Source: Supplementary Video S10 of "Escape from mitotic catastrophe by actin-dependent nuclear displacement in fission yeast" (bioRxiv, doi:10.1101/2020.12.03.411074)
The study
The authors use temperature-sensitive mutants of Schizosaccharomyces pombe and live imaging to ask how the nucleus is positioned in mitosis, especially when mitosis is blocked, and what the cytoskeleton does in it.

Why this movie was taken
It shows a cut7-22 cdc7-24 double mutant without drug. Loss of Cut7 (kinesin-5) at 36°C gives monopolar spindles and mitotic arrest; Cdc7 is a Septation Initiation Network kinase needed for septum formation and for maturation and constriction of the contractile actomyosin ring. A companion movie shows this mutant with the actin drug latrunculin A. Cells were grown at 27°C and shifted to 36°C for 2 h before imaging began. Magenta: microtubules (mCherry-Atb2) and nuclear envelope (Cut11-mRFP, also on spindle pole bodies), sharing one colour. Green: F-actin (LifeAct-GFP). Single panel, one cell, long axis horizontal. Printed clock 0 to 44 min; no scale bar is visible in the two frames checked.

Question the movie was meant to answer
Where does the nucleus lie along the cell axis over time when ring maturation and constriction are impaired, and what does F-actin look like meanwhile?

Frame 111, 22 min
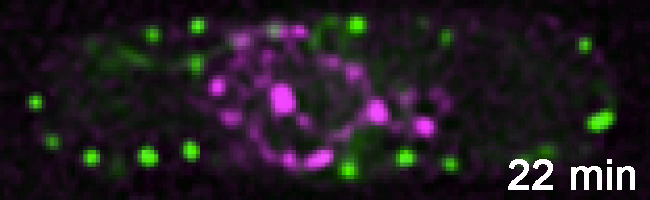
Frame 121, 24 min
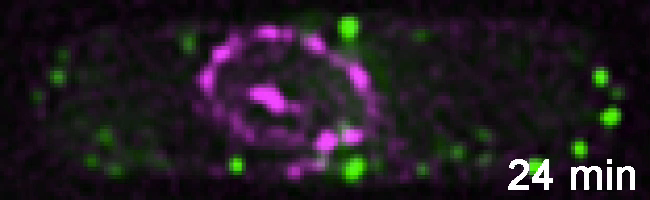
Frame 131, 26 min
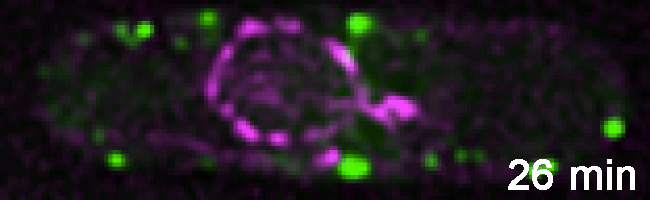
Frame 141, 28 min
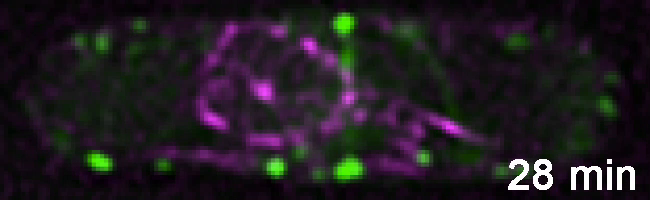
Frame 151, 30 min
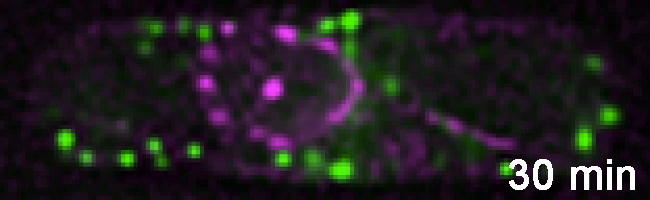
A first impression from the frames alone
An Atb2/Cut11 spot docks at one base of the medial actin just before cytoplasmic microtubule-like lines appear there. Seen: as the lobe folds away at 24 min, two bright Atb2/Cut11 pieces sit against one medial LifeAct spot. A compact spot remains beside it at 25 and 26 min. At 26 min a thin line along the cell side runs toward the nearer tip and ends at or very near this spot. At 28-29 min lines lie on both sides of the same cortical site. Established: fission yeast normally forms an equatorial microtubule-organizing centre at the division ring late in mitosis, and this needs Septation Initiation Network signalling. Inference: the spot may be a nucleation or capture site on medial actin despite impaired Cdc7. That would mean residual signalling, an independent route, or a microtubule end simply caught there. The notes describe the lines but do not link them to this site.

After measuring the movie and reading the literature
Envelope-like scrap touches division-site actin before microtubules return
In one yeast cell held in mitosis, a bright scrap from the collapsing nuclear lobe briefly touches actin at the future division site and microtubule-like lines then appear in the cytoplasm, but only one of six lines measured in the next three minutes came within half a micrometre of that spot, so nothing shows they start there.

What cannot be tested comes first. Envelope and tubulin share one colour, images are one minute apart, and this is one event in one cell. Growth direction and gamma-tubulin at the site are out of reach.

What is seen: as the nuclear lobe collapses, a bright magenta piece lies against the lower medial actin in 3 of 3 images at 24-26 minutes. Thin lines appear in the cytoplasm from 26 minutes, clearest on the left at 27 and 29 minutes (5.0 and 8.6 SD). So the order given by the first reader is right.

The link is not supported. The spot has gone by 27 minutes, when lines are clear. Nuclear signal touches this actin site in 76% of frames and in nearly all of the first 15 minutes, without lines. The faint 26-minute line falls to background about 0.8 um before the spot. At 27-29 minutes, 1 of 6 detected lines comes within 0.5 um of the site; the others stay 1.5-4.0 um away (scale estimated).

Several measurements go the other way. The one near piece is real signal with little green leakage along most of its length. Faint stretches bring the left line to perhaps 2.6 and 1.7 um at 28 and 29 minutes. Later, 5 of 34 candidates over 26-44 minutes pass within 1 um, though two are cut by the nuclear mask and one depends on a shifted site estimate. The spot joins the nuclear outline only at a low threshold, so calling it envelope is an inference. The nuclear dot stays bright until about 35 minutes, so mitotic exit at 26 minutes is inferred too.

I still favour coincidence between lobe collapse and the ordinary return of cytoplasmic microtubules, at about 75%. Cytoplasmic nucleation is off during mitosis, wild type regains lines by 12-14 minutes in Video S1, and the later lines here follow the lower nuclear edge rather than the actin spot. The nucleus or lobe may itself be the source of some lines.

The paper prints this cell in Fig. 3A with folded lobe and lines, without comment in the legend or the passages read. Static cut7-22 cdc12-112 cells, described as lacking a ring, also show lines. None of 5 other movies opened repeats the sequence, but none is the same genotype without drug.

The nearest paper opened, PMC2989437, describes Mto1 at ring actin through Myp2; PMC10047812 states the need for SIN and APC. Only one piece in one frame is left as new, at about 7%.

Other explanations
1. Equatorial microtubule-organizing centre despite cdc7-24. For: 1 of 6 lines at 0.4 um (28 min), and some late lines pass within 1 um. Against: 5 of 6 are not near; spot vanishes; no array builds up. Needs Alp4/Mto1 imaging, not available. About 8%.
2. Microtubules nucleated on or released from the lobe or nuclear envelope. For: the long right line at 28-29 min lies where the lobe was at 27 min; late lines follow the lower nuclear edge. Against: the first left line is on the other side. About 30%, and compatible with the best explanation.
3. Microtubule end caught at medial actin. For: the same one piece. Against: gap at 26 min. About 5%.
4. Colour leakage or decoding artefact. Against: green is only 21-35 over most of the 28-min piece, and blue leakage is small; high green at both its ends. About 2%.

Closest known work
Nearest, PMC2989437 (opened as passages): Mto1 reaches ring actin after anaphase onset through Myp2 and needs actin; cdc7-24 keeps Mto1 at mitotic spindle poles. Same: ring actin as nucleation site, same allele. Differs: no cut7 block, and no ring test of cdc7-24 in the passages read.
PMC10047812 (passages): Mto1 at the ring depends on Myp2 and on SIN and APC activation; array of post-anaphase microtubules. Differs: normal anaphase.
PMC4918325 (passages): cytoplasmic nucleation off in mitosis through Mto2.
PMC7814194 (passages): published source paper.
Heitz 2001 (reference only) and PMC2953530 (abstract only): not opened.
What is left as new: only the one-frame piece beside the actin in a SIN-impaired monopolar cell, which is not established.

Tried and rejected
Line finder before 27 min: long hits are nuclear outline where the mask failed, so not counted. After 27 min it also picks up outline fragments, so 5 of 34 is not a clean rate. Cortex kymographs: no fixed point of origin visible, but nuclear signal hides much of the site. Ridge score: 7.6-19.5 SD on the left of S2 at 28-30 min is the shed lobe, not a line. Right-side score in the main movie is weak (1.6 SD at 28 min) though the line is visible; the window missed most of it, so it is no negative. S11 showed no ridge above 3.6 SD, and that one was at 5 min. My first claim that the piece is envelope was too strong; the threshold test supports it only partly. S3-S7 unopened (5-movie limit).

